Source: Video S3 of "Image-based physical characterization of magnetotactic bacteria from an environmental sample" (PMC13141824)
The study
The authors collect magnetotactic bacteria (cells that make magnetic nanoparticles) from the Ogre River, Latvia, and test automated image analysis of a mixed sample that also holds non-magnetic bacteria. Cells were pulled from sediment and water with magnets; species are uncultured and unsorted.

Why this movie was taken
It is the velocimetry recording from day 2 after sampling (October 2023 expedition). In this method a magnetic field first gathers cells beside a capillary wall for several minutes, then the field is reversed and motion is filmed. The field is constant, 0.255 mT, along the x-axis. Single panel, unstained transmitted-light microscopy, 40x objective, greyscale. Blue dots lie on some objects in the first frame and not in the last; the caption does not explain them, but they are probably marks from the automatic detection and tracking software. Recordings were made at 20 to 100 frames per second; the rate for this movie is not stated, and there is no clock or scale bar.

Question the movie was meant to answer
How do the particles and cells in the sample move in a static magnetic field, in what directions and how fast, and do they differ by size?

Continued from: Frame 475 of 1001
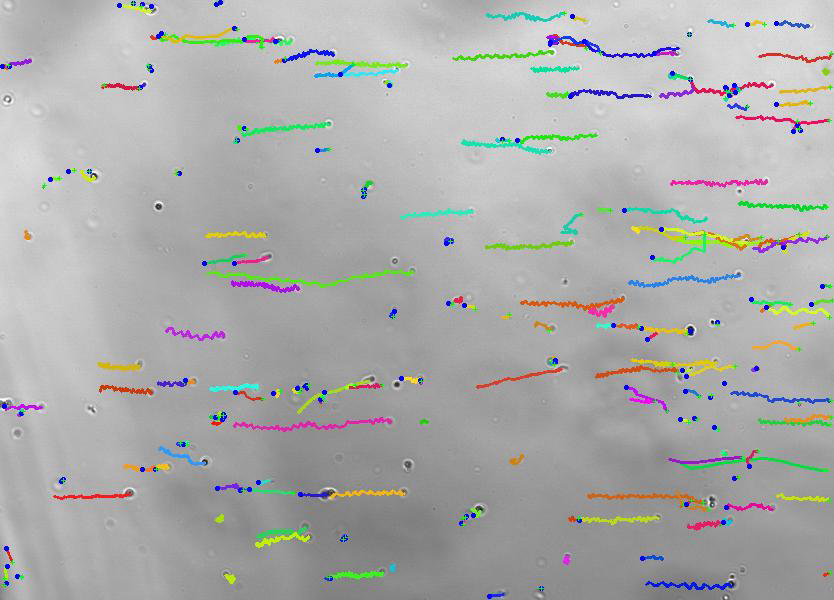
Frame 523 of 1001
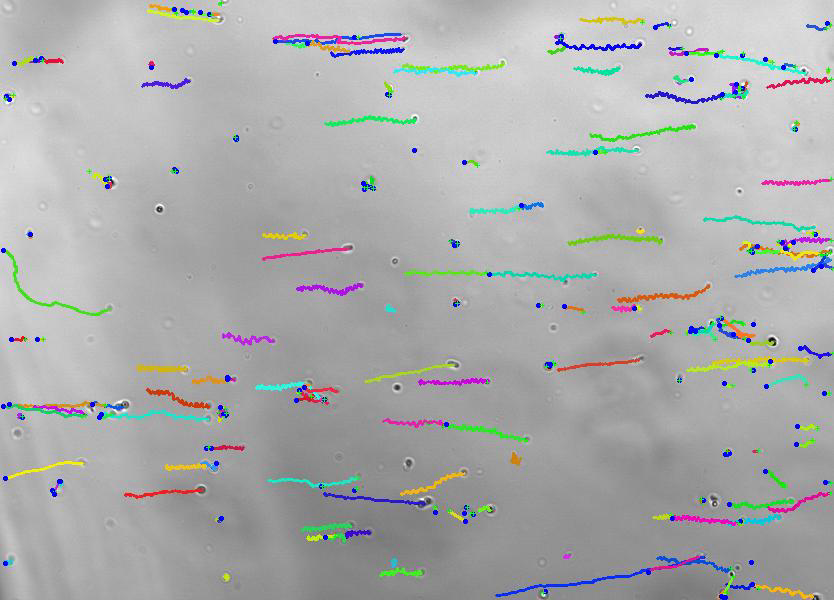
A magnetotactic cell now probably shows its compass needle at work: a new arrival enters at the wall side swimming almost straight across the field, then bends through most of a right angle and runs along it. Within about 25 frames its path is about a sixth of the field's width long, one of the fastest paces now in view, and it turns without stopping. Magnetic torque rotating a body that its flagella keep pushing would give such a smooth arc; deflection by the nearby wall could also contribute.

Other headings recover less. A fast, smooth swimmer along the bottom keeps a slant of about 11 degrees over nearly a quarter of the field, and a zigzagging cell just ahead of the multi-lobed body veers off axis. That body covers more ground than the zigzagger and roughly halves the gap, so its bulk does not prevent faster progress.

The mid-field overtaker keeps its nearly threefold lead in speed. Quick arrivals still join, but they are now exceptions: fewer than one migrant in ten moves at a pace that more than half reached around frame 110, and the typical speed has about halved. Slower swimmers therefore dominate, as expected if the fast cells crossed first.

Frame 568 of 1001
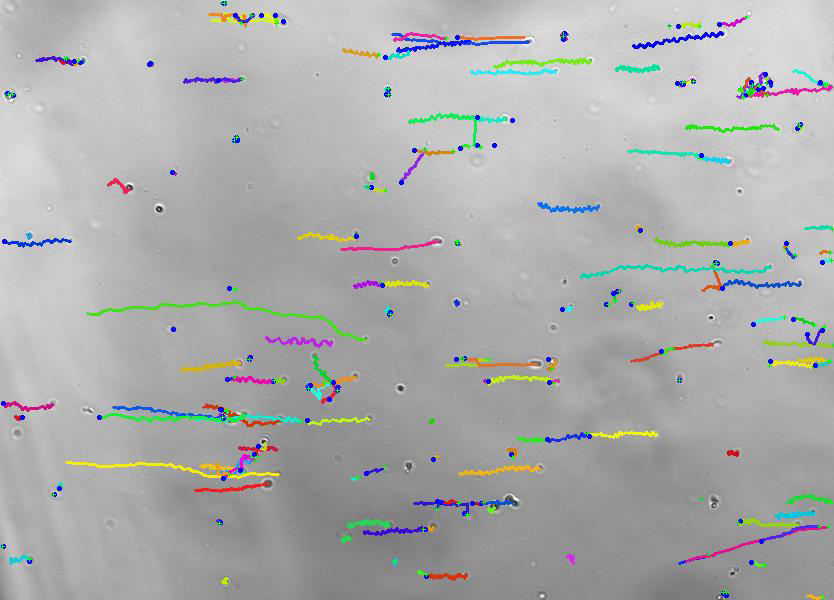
The magnetotactic cells keep migrating along the field, and the arrival that turned at the wall now shows that a fast swimmer can lose and regain its line well away from that wall. It advances about 277 pixels at a fairly even pace, drifts gradually off axis, then sidesteps about 20 pixels and begins to level out. No obstacle is evident at the bend, so uneven flagellar thrust opposed by magnetic torque is plausible, though contact with the glass could also do this.

Other headings recover more fully: an elongated mid-field cell and the zigzagging cell just ahead of the multi-lobed body both flatten their slants. The fast swimmer along the bottom does not, keeping roughly 14 degrees.

The multi-lobed body covers about 95 pixels, passing close beside a stationary ringed body without slowing. Its lobes change orientation as it goes, so it probably rolls as a unit. Only a few fresh cells enter. The right-angle track in upper mid-field is probably a linking error.

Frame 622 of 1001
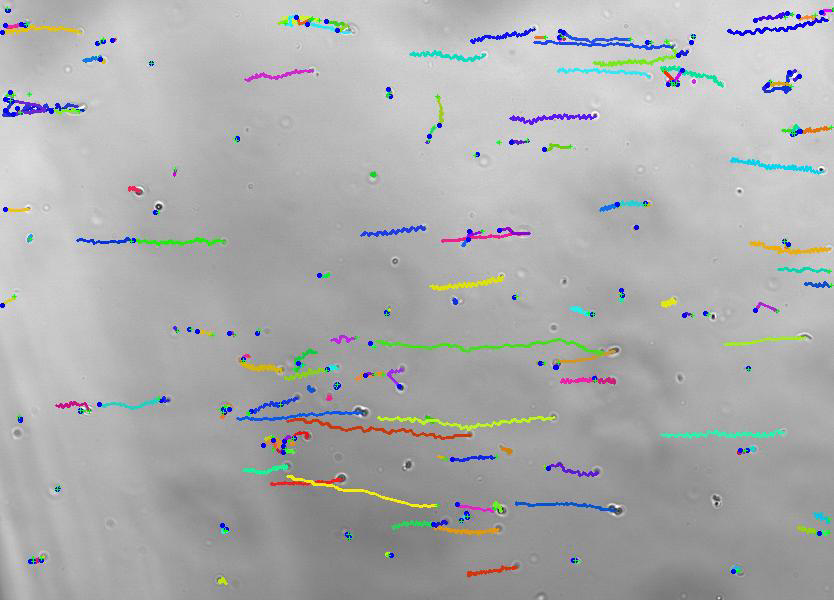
The magnetotactic cells stay on the field axis, and the fast swimmer that sidestepped now levels out for about a fifth of the field's width, supporting magnetic realignment. It covers more than a quarter of the field, somewhat slower per frame than before, so pace is not wholly fixed. At the end its path converges with an elongated cell's, and the tracks there may be confused.

Two swimmers with rippled tracks, one just below the other, each cover about a fifth of the field. That corrects my link between zigzags and slowness: helical wobble need not cost much progress.

Another fast wall-side arrival loses its track, but a new one soon starts farther along its line at matching pace, probably the same cell. One zigzagging body near mid-field does the opposite of the migrants: having climbed across the field, it curls back against the migration. A visible body leads the path as it turns, so this is real swimming without firm magnetic steering, perhaps by a non-magnetic or weakly magnetic cell. A separate sharp hook that starts on a stationary ringed body is only a linking error. The multi-lobed body covers about an eighth of the field, close to its usual pace. A few cells still enter.

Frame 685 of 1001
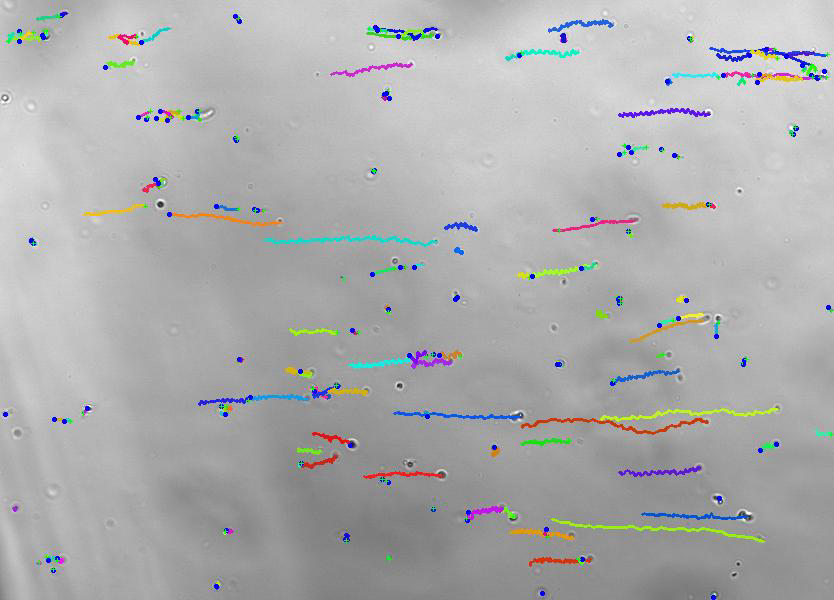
The magnetotactic cells keep migrating along the field, and several pass close to other bodies without losing pace. A fast swimmer along the bottom slips beside a ringed body and gains a new track beyond it, covering more than a third of the field's width at a gentle slant. A smooth wall-side arrival passes a stationary round body, also changes track, and covers more than a quarter. Brief contact or near-field drag therefore seems to cost them little, while matching pace suggests each pair of tracks belongs to one cell.

The elongated mid-field cell slants about 20 degrees, then flattens, as magnetic torque would favour. A smooth-tracked cell lower down dips and recovers, supporting undulation around the axis. The zigzagging cell whose track had been joined to a stationary ringed body simply moves forward.

A large, curved cell advances about a seventh of the field's width, its outline changing as if it rolls. About half as many migrants are in view as at the peak of the migration, and the lower wall side is nearly empty of entering cells, so release continues mainly higher up.

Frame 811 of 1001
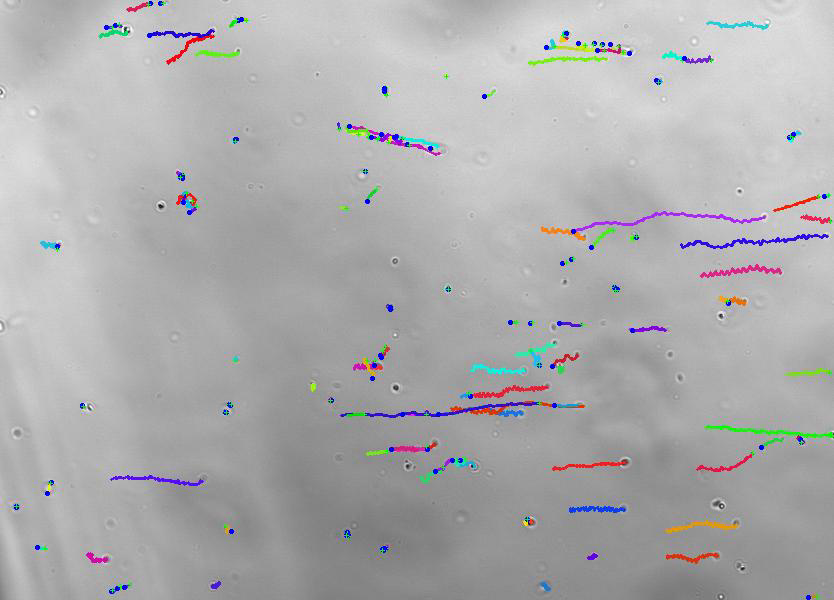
The magnetotactic cells keep swimming along the field, and lane crossings show how separate their speeds are. A fast smooth swimmer advances about 520 pixels along a gently undulating path, passing a tight zigzagger that covers only about 115. As they meet, the fast cell's track appears to switch to the zigzagger while the fast cell gains a new label, so such swaps can mix two cells' speeds.

A wall-side arrival crosses roughly 500 pixels under a chain of labels at a nearly even pace, overtaking several zigzaggers. Another follows lower down at less than half that pace. I therefore wrote off the lower wall side too early, although few others enter there.

The large, curved cell keeps its earlier pace of about 2 pixels per frame but turns from nearly level to a lasting slant of about 13 degrees. Its flagella keep driving it; asymmetric thrust from a bent body, or an oblique magnetosome chain, could offset its heading. Large far-side swimmers leave, thinning the migration.

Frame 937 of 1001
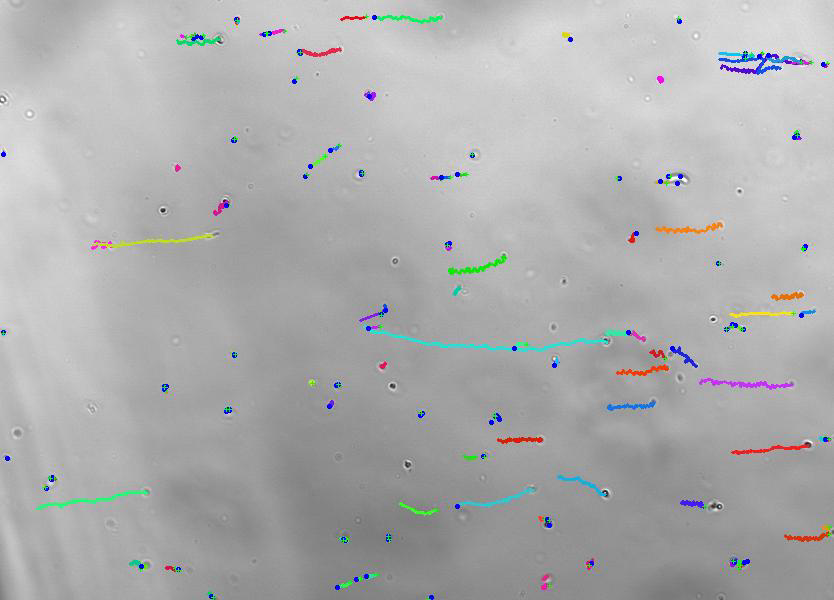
The magnetotactic cells keep migrating along the field, and the large, curved cell now shows slow recovery of heading. It advances about a quarter of the field's width at its usual pace while its slant flattens from roughly 10 degrees to 3. That corrects my "lasting slant": weak magnetic torque working against drag on a big body, or a change in thrust, would explain it better than a fixed chain offset.

A fast wall-side arrival covers more than half the field at a nearly even pace, dipping and then curving back. Its label jumps to a stationary body it passes, but the cell continues under a new one. Another arrival overtakes a tight zigzagger in its own lane at about five times its pace, again pointing to individual propulsion.

A slow zigzagging cell near mid-field swims straight across the field, then bends through nearly a right angle and runs along it, its body leading the path throughout. Torque would favour that turn, but by the end its path climbs off axis again, so the field holds this cell loosely, if at all. Two new arrivals at different heights show that release continues.

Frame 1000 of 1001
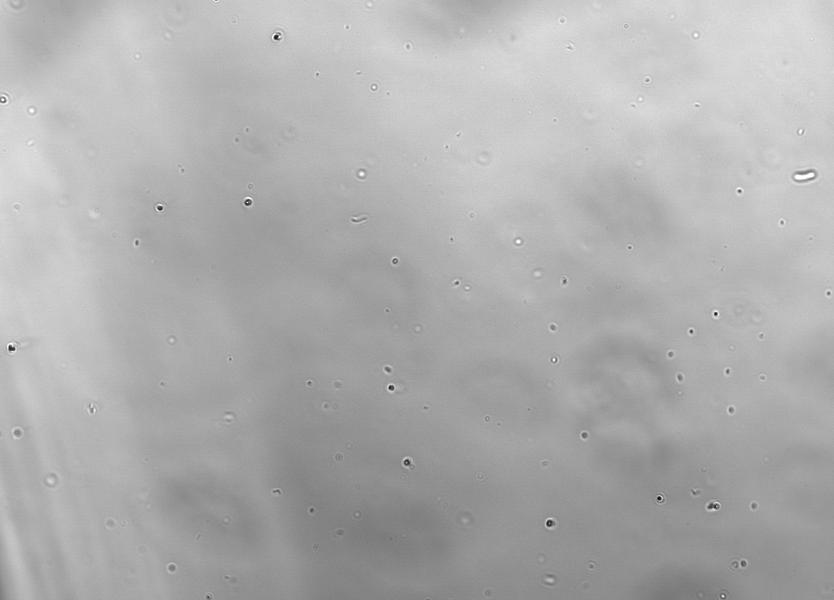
The magnetotactic cells are still migrating along the field when the recording ends. The absence of tracks in the last frame is only a missing overlay.

A fast wall-side arrival advances about half a percent of the field's width per frame and closes most of the gap to a neighbour moving at little more than half that pace. Lower down, another cell passes right beside a dark one about a third as fast without stopping. Individual propulsion and drag therefore remain the best explanation for the speed spread.

The large, curved cell covers about a seventh of the field, now almost level, supporting slow magnetic realignment. The mid-field zigzagger that had turned along the axis does not hold it: it bends across the field again, then curls back against the migration as it goes out of focus. It is more likely non-magnetic or weakly magnetic than steered, and its earlier turn is poor evidence for torque.

Overall, swimmers share a direction but differ at least fivefold in speed, with apparent size a poor predictor. Those still crossing are typically about a third as fast as the migrants around frame 110. A dark body newly present at the wall side suggests arrivals are not exhausted, while several round bodies have stayed in place, as expected without bulk flow.

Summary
Magnetotactic bacteria carry magnetosomes, usually in chains, that act as a compass needle. A uniform field turns this needle but barely pulls it, so flagella must supply the travel. At frame 1 the community was sparse and mixed. From about frame 39, many cells streamed away from the wall side along the field, probably the population gathered before reversal. Migrants in view peaked at roughly frames 200 to 280, stayed at about two thirds of that until about frame 520, and fell to about a third by the end, with a trickle still arriving. The fastest came first: typical speed fell about threefold from frame 110 to the end, while individual cells did not slow on average as they crossed. This fits a population sorting itself by speed, not tiring. Several round bodies stayed in place, and neighbours overtook one another (frames 244, 319, 1000), so bulk flow explains little. Headings wandered around the axis and often recovered: an arrival turned from across the field to along it near frame 510, and sidestepped and levelled out by 622. Others kept their slant, climbed across the field (frames 319 to 385) or curled back against the migration (around frames 590 and 990), so steering was not equally firm in every swimmer.

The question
The movie answers this partly. Direction is clear: nearly all swimmers that hold a course travel along the x-axis away from the wall side (frames 115 to 1000), while other bodies jitter in place and a few move obliquely or backward. In the companion recording in an alternating field, swimmers from this river trace repeated U-turns, which supports magnetic steering, though not for each cell here. Relative speed is fairly clear, differing about tenfold between the slowest and fastest migrants, but without frame rate or scale it cannot become a physical speed. Size predicts speed poorly: two large, dark cells differed about twofold (frames 115 to 268), a multi-lobed body outpaced a small zigzagger (frame 475), and across the swimmers apparent area showed no clear relation to speed, though focus blurs that measure. Broken, swapped and missed tracks limit any automatic size comparison.

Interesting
First, speed sorts the migrants. Because fast cells cross early, the mean speed depends on when it is measured after field reversal. I am confident of the falling speed and fairly confident of the cause; unequal starting distance may also contribute. Recording the same gathered population from the moment of reversal, with every crossing time noted, would test it.

Second, swimmers follow smooth or zigzag paths, consistent with helical swimming, as measured in a magnetotactic coccus [PMC7010408]. Tight zigzags often go with slow travel, but a slow cell with the same wobble rate would draw tighter turns anyway, and rippled cells can be quick (frame 622). Different flagellar arrangements are only one possibility; high-speed imaging with flagellar staining could test it.

Third, a large, curved cell took from about frame 811 to 1000 to level its slant. Weak magnetic torque against high drag could explain this, but a change in thrust or surface contact could too. My confidence is low to moderate. Timing U-turns at several field strengths, then imaging magnetosomes by electron microscopy, would test it.

Fourth, a multi-lobed body advanced steadily and seemed to roll as a unit (frames 319 to 622). It may be dividing cells, an attached group or a multicellular magnetotactic bacterium. I am confident it moved together, but unsure what it is; membrane and DNA staining, with field reversal, could distinguish these.

